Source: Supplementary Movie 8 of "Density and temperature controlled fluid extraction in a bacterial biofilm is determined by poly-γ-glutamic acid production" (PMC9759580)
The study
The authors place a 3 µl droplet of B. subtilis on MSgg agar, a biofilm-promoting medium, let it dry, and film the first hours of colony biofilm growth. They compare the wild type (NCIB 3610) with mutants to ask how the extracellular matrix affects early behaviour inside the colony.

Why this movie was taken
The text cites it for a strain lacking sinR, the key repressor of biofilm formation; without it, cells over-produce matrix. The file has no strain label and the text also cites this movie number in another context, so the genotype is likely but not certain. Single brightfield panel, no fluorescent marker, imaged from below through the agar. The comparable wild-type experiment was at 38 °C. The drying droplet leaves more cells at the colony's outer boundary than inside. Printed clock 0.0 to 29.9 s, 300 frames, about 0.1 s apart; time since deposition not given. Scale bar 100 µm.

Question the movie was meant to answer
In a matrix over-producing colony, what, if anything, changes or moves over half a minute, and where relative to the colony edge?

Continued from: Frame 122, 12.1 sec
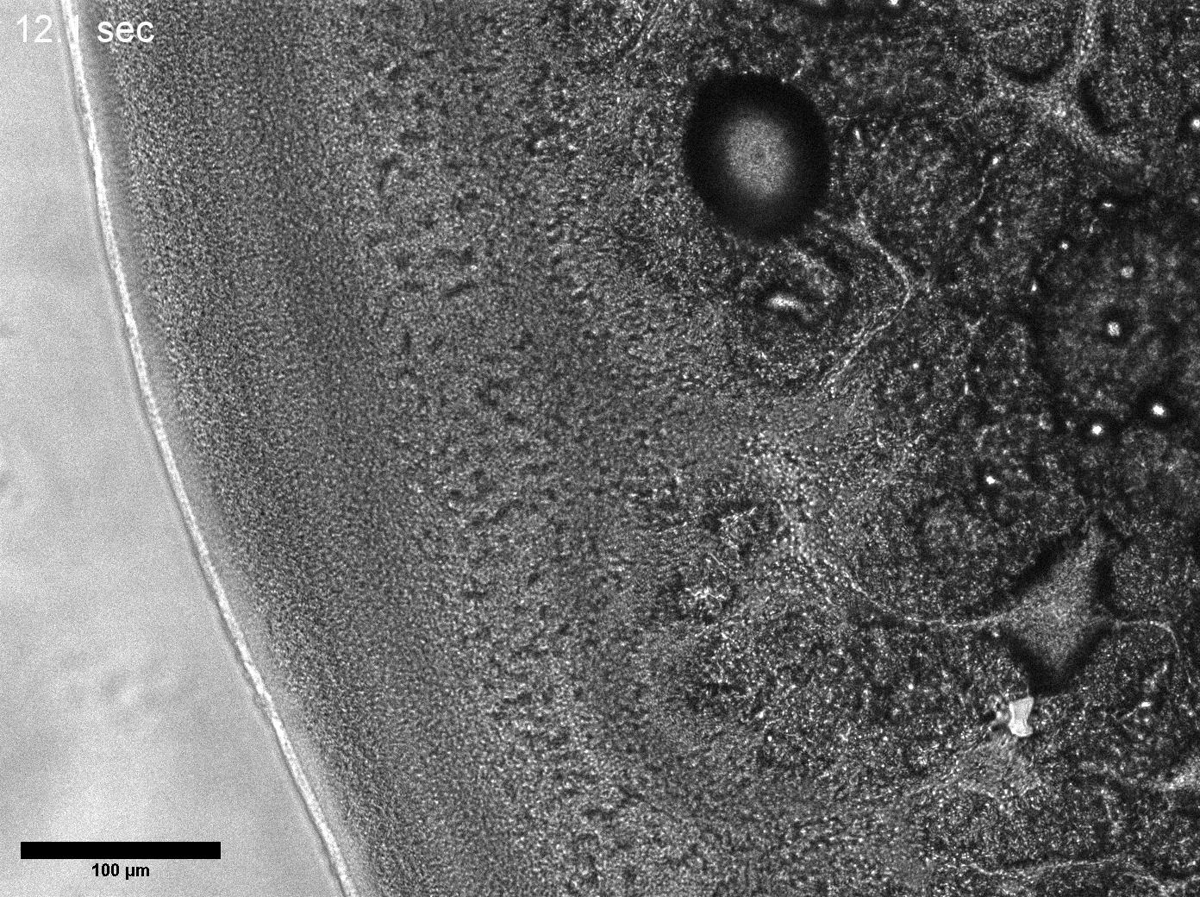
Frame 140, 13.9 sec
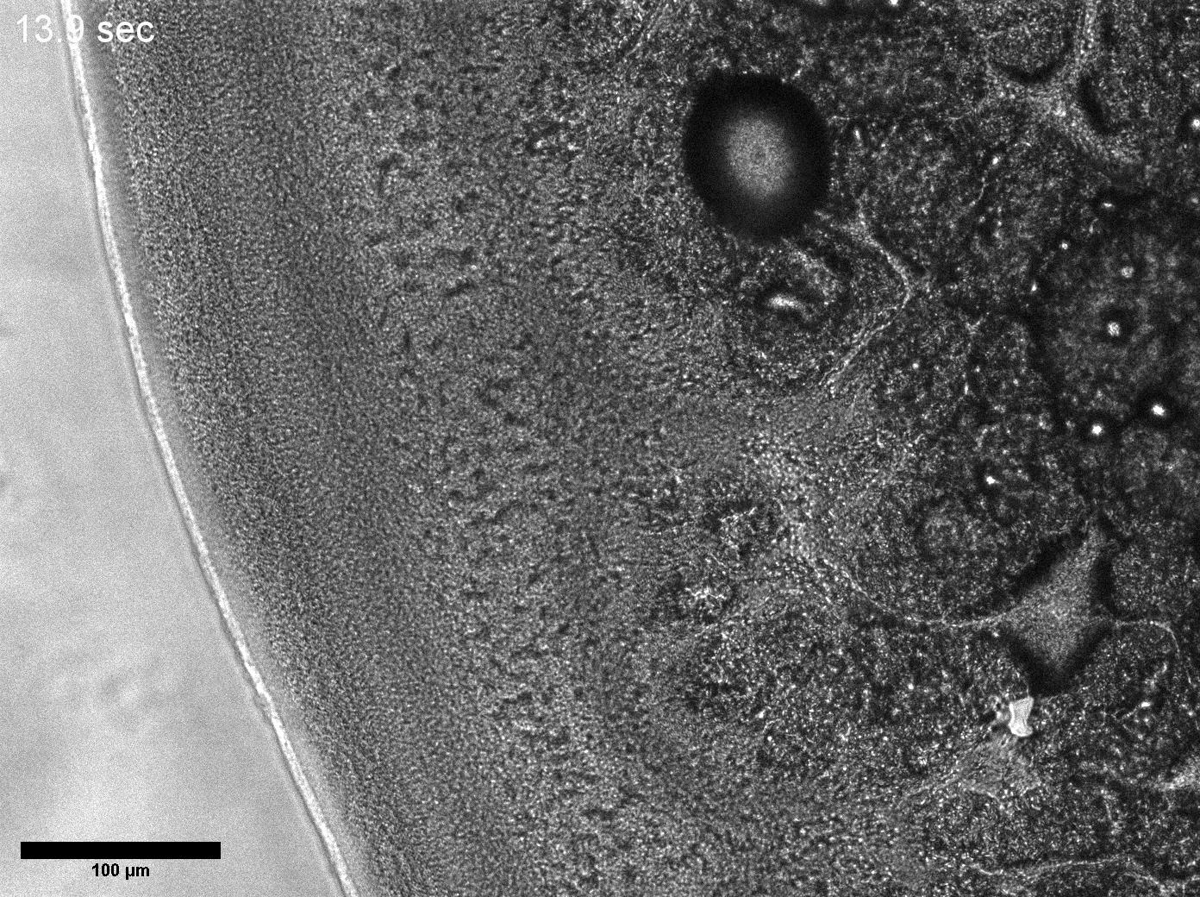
The rim's cells do not spring back to where they were. The likeness between the grain and its earlier pattern falls steadily with time, from about three quarters after 1 s to about a fifth after 10 s, without any later recovery. An elastic layer rocking about fixed positions would regain its pattern. The outer band therefore behaves more like a very viscous, crowded fluid, and the drift along the edge carries its cells a µm or more in this time.

Further in, most of the pattern is never lost, so cells there could be elastically held, jammed or simply immobile. Matrix links are a likely reason, but they are unseen.

The dark streak and belt keep their positions and contrast, since a slight overall brightening around now affects bare agar and colony alike. The boundary has advanced a little over 0.5 µm.

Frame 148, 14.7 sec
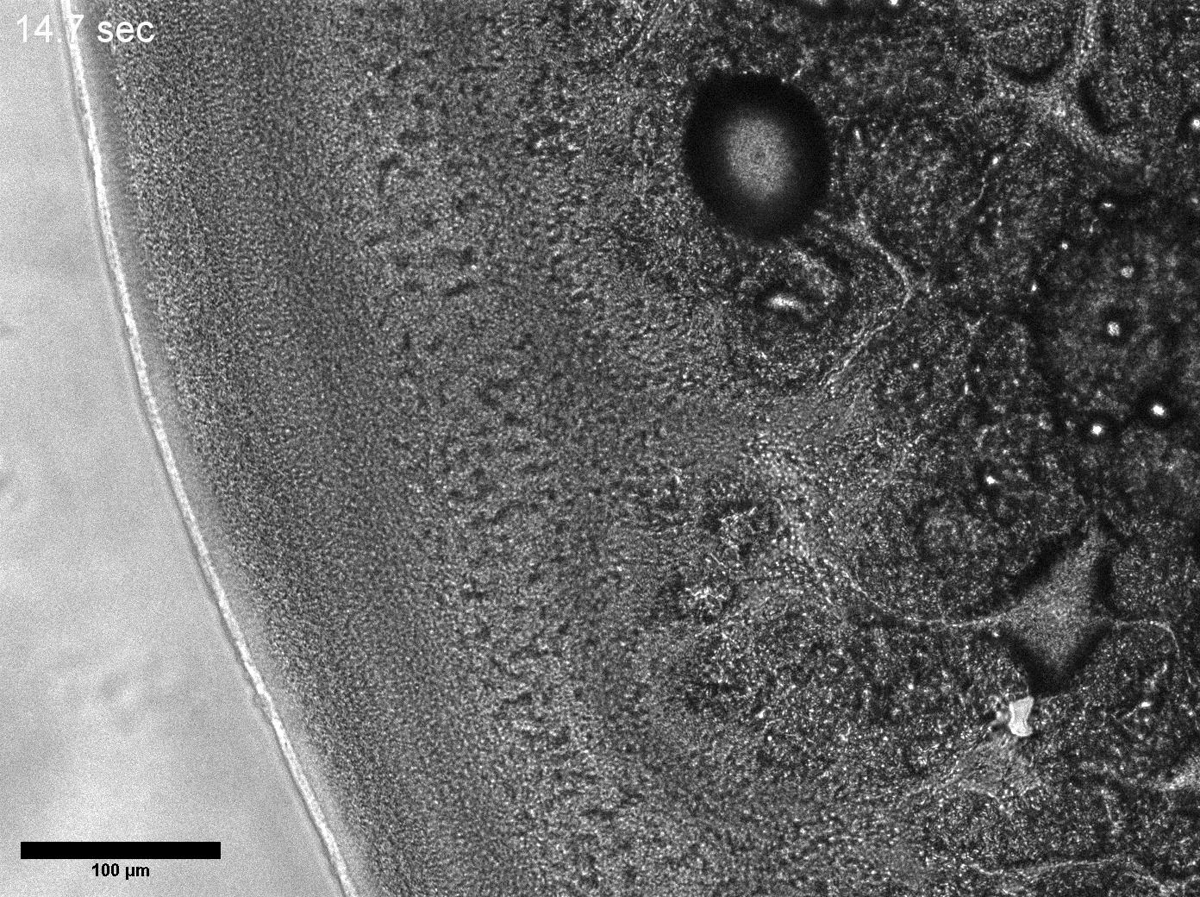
The colony did not visibly change state in these 0.8 s, and the slow displacements continue. Nearly 15 s after the start, the boundary has moved outward about 0.6 µm and the dark patches a quarter of a µm or so in the same direction, while the deep domains have shifted less than 0.1 µm. The patches therefore creep at only about 0.02 µm/s.

The mobile cells around the patches move somewhat faster than the patches themselves, both outward and along the edge. That difference means the patches are held back, probably by matrix or by adhesion to the agar, while loosely attached cells slide past them.

The belt and streak between the patches and the edge neither strengthen nor weaken. In the outer 80 µm, cells are still carried along the edge at 0.15 to 0.2 µm/s.

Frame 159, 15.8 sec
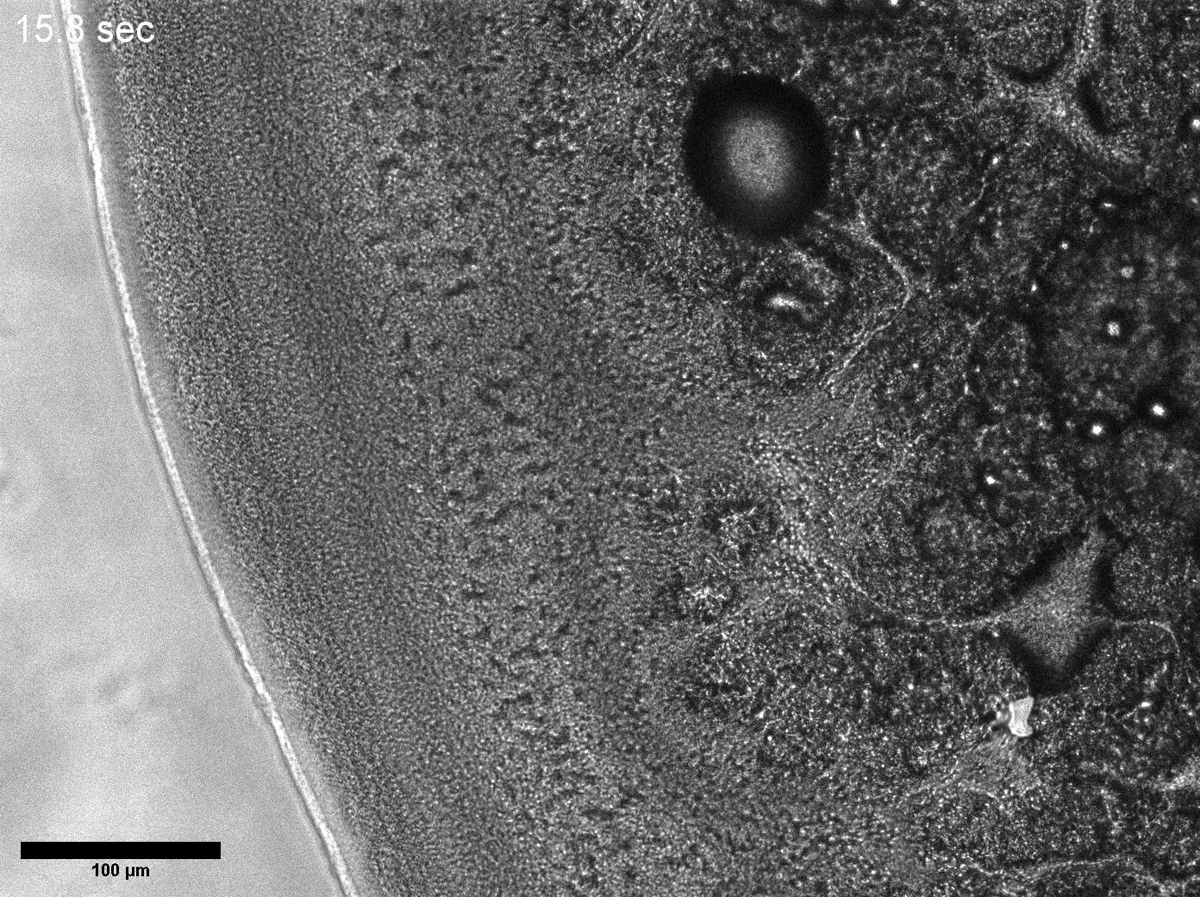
The colony's boundary is advancing, steadily but unevenly. Since the start it has moved about 1 µm outward along the fastest part of the visible margin and about 0.3 µm along the slowest, roughly 0.06 against 0.02 µm/s. The deep domains stay put, so this is true movement of the edge.

Growth could be enough to explain it. A rim 150 µm wide, doubling every 30 to 60 minutes and pushing all its new area outward, would advance at about 0.03 to 0.06 µm/s. Fluid drawn from the agar and spreading the wet layer would also fit, and uneven wetting or cell number could make some stretches faster.

Within the rim the dark belt keeps its width and contrast over this interval, and the cell-scale reshuffling continues at its usual rate. The dark patches and domains hold their arrangement.

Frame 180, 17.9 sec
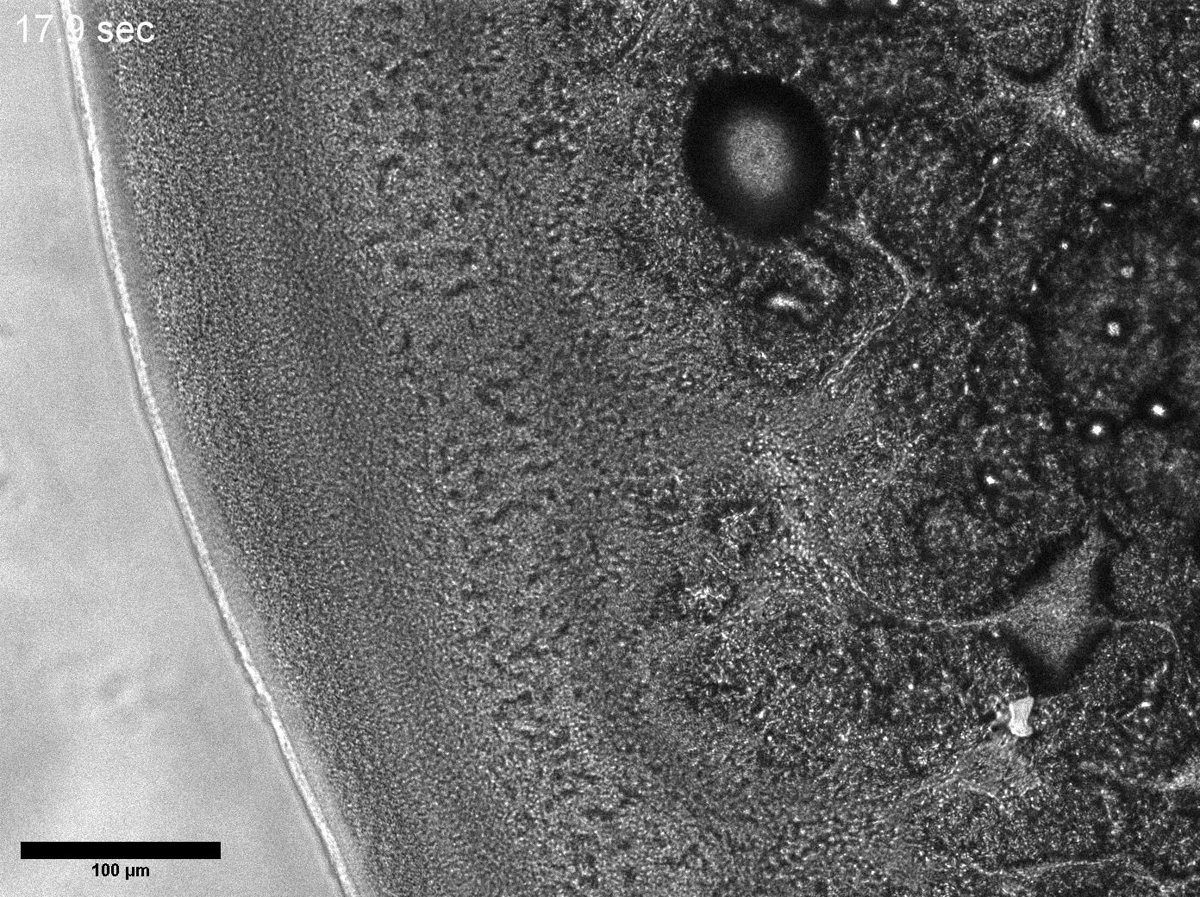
The colony stays in the same state for another 2.1 s. The drift along the edge is uneven in a telling way. Within about 80 µm of the boundary nearly the whole visible rim moves in the same sense, but deeper, at 100 to 130 µm, only one half of it moves appreciably, at about 0.1 µm/s. That is the half where the boundary is advancing fastest. Outward spreading and sideways creep therefore seem to share a cause, perhaps a wetter or more cell-rich stretch that shears more easily.

The belt, streak and lighter strip keep their contrast, and the dark patches keep their spacing.

In other work, *sinR* mutants make matrix constitutively, and the EpsE protein from the matrix operon disengages flagella (PMC3000366). A rim that creeps and jostles but does not swim would fit such a strain, although crowding alone could do the same.

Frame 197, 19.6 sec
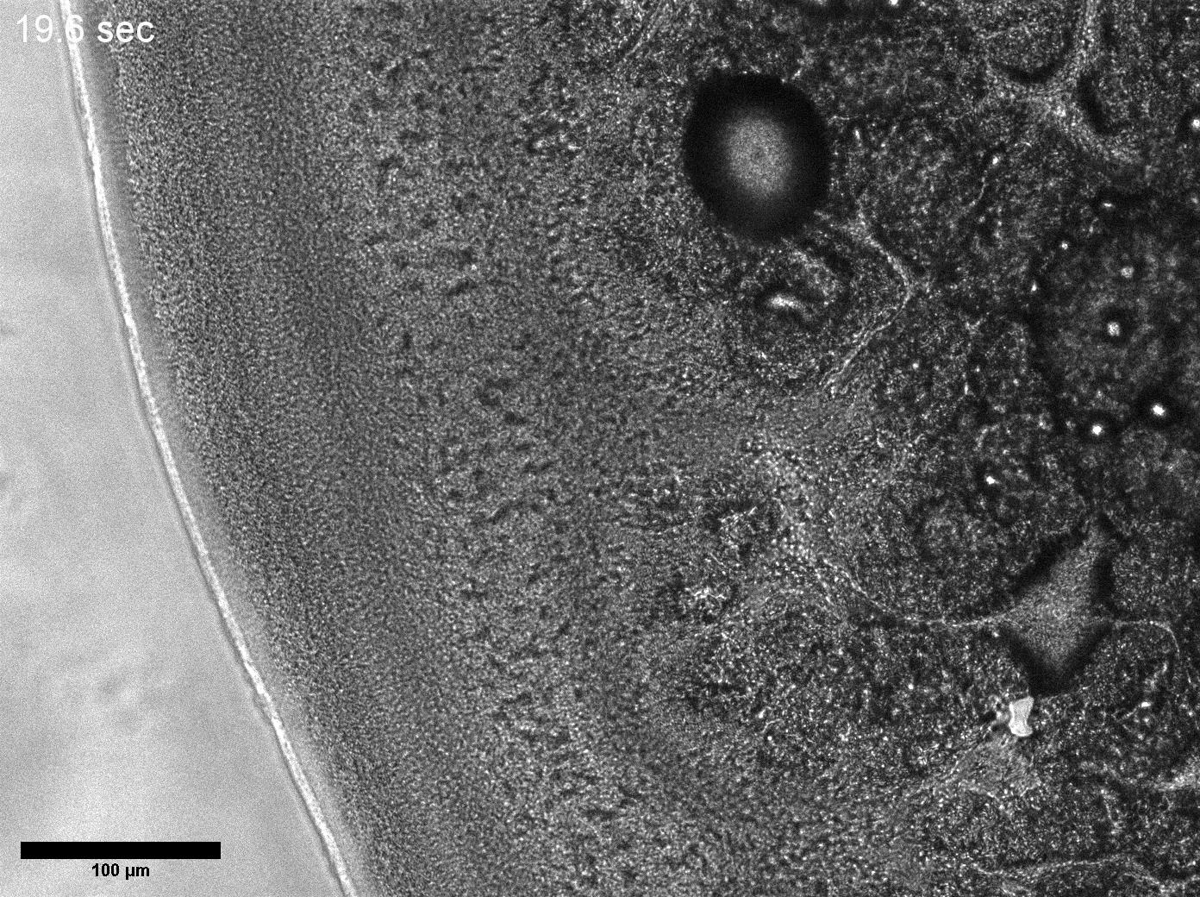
The colony remains in the same state for another 1.7 s, and its activity is strikingly constant. The rate at which the rim's grain reshuffles has not varied by more than a percent or two from one few-second stretch to the next since the start, and the drift along the edge keeps its sense and roughly its speed. Bursts of motility, a passing pulse or a settling layer would each have made these rates rise or fall.

A steady rate points to a process running continuously, such as thermal jostling, slow growth or a constant low level of flagellar work.

The standing belt and streak run along the edge for hundreds of µm and do not change in contrast. They show a fixed profile of packing or thickness and give no evidence of cells shifting together. The boundary has advanced nearly 0.8 µm.

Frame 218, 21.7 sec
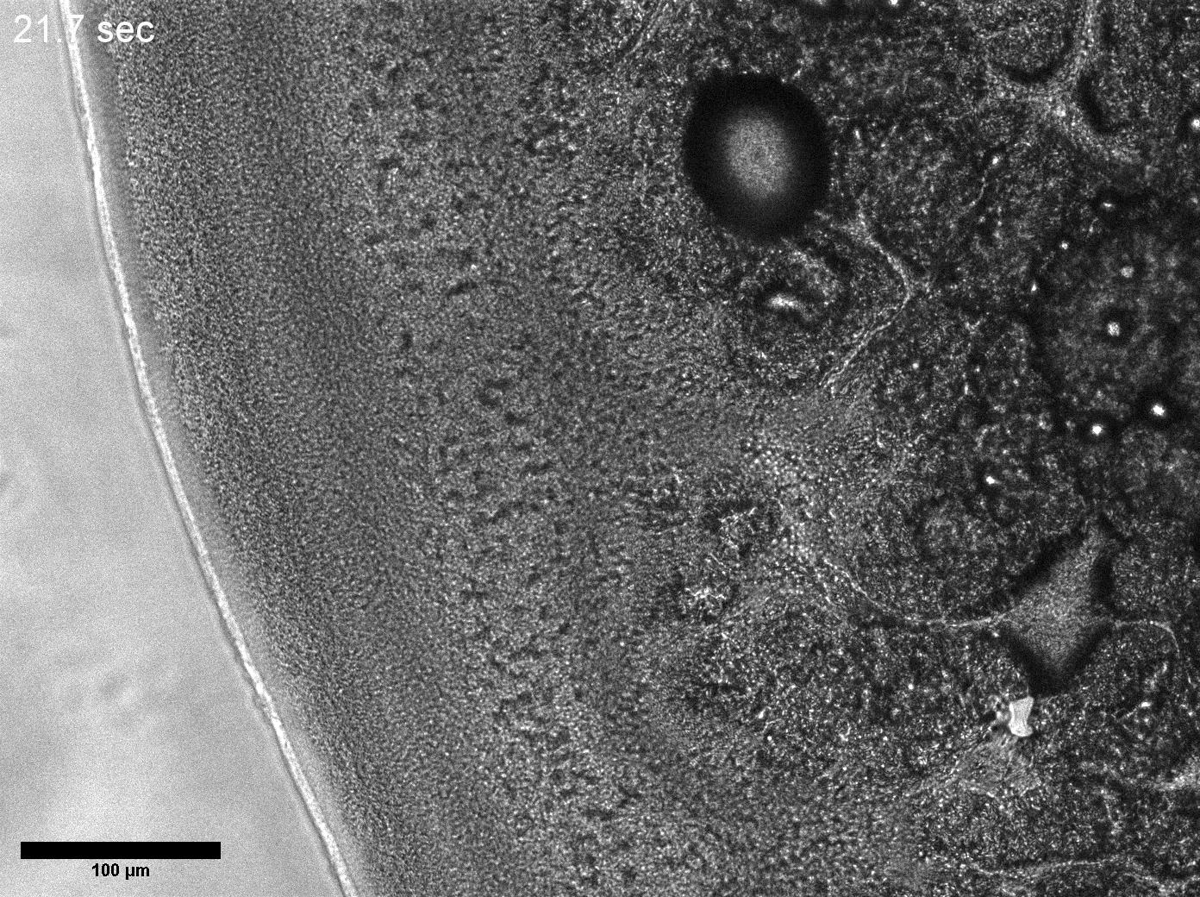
The colony stays in the same state for another 2.1 s, and the slow movements now add up. Rim cells 40 to 80 µm from the boundary have been carried roughly 3 to 4 µm along the edge, more than a cell length, while the boundary itself has advanced about 0.9 µm. The dark patches have moved about a third of a µm toward it, and the deep domains remain within 0.1 µm of their starting places.

The rim is therefore shearing over the patch zone and the interior. A layer can do that only if links between its cells, or to the agar, break or stretch on this timescale, so the outer band cannot be a rigid matrix-bound sheet. The patches' near stillness suggests stronger anchoring, by matrix or by adhesion.

The belt and streak keep their contrast and place throughout.

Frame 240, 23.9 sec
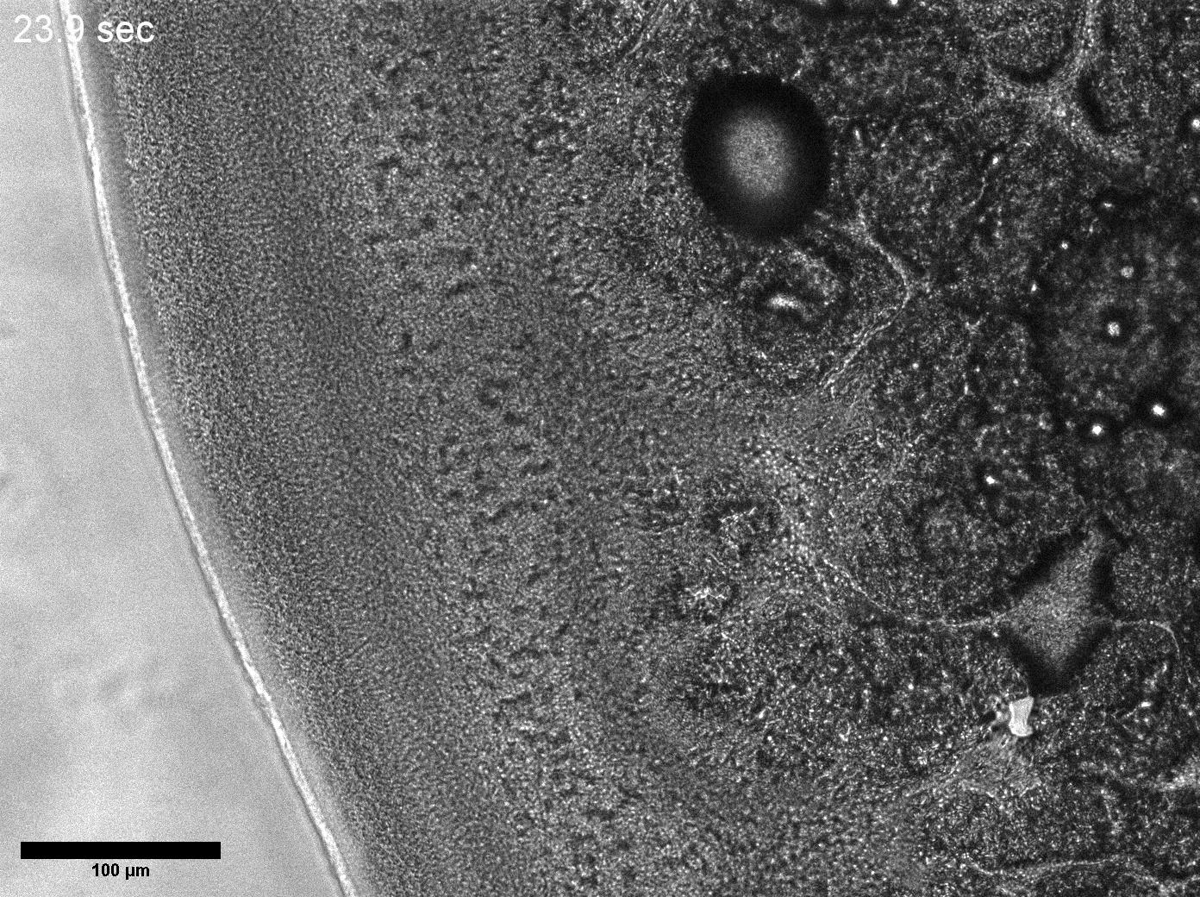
The colony stays in the same state for another 2.2 s, but its interior is not uniformly still. The angular pocket between the clumped domains keeps its outline, yet the fine texture inside it and in the bright seams running from it changes slowly. Over 10 s the seams lose about 15% of their pattern and parts of the pocket's edge nearly half, while the domains beside them lose only 2 or 3%. Cells are probably suspended in fluid there and free to jostle, whereas cells in the domains are packed or bound.

Mobility thus seems to go with available fluid or loose packing, and not only with nearness to the colony edge. This weakens matrix as the sole explanation for where cells move, though matrix may decide which regions stay packed.

In the rim the reshuffling, the drift along the edge and the boundary's advance continue, with the belt unchanged.

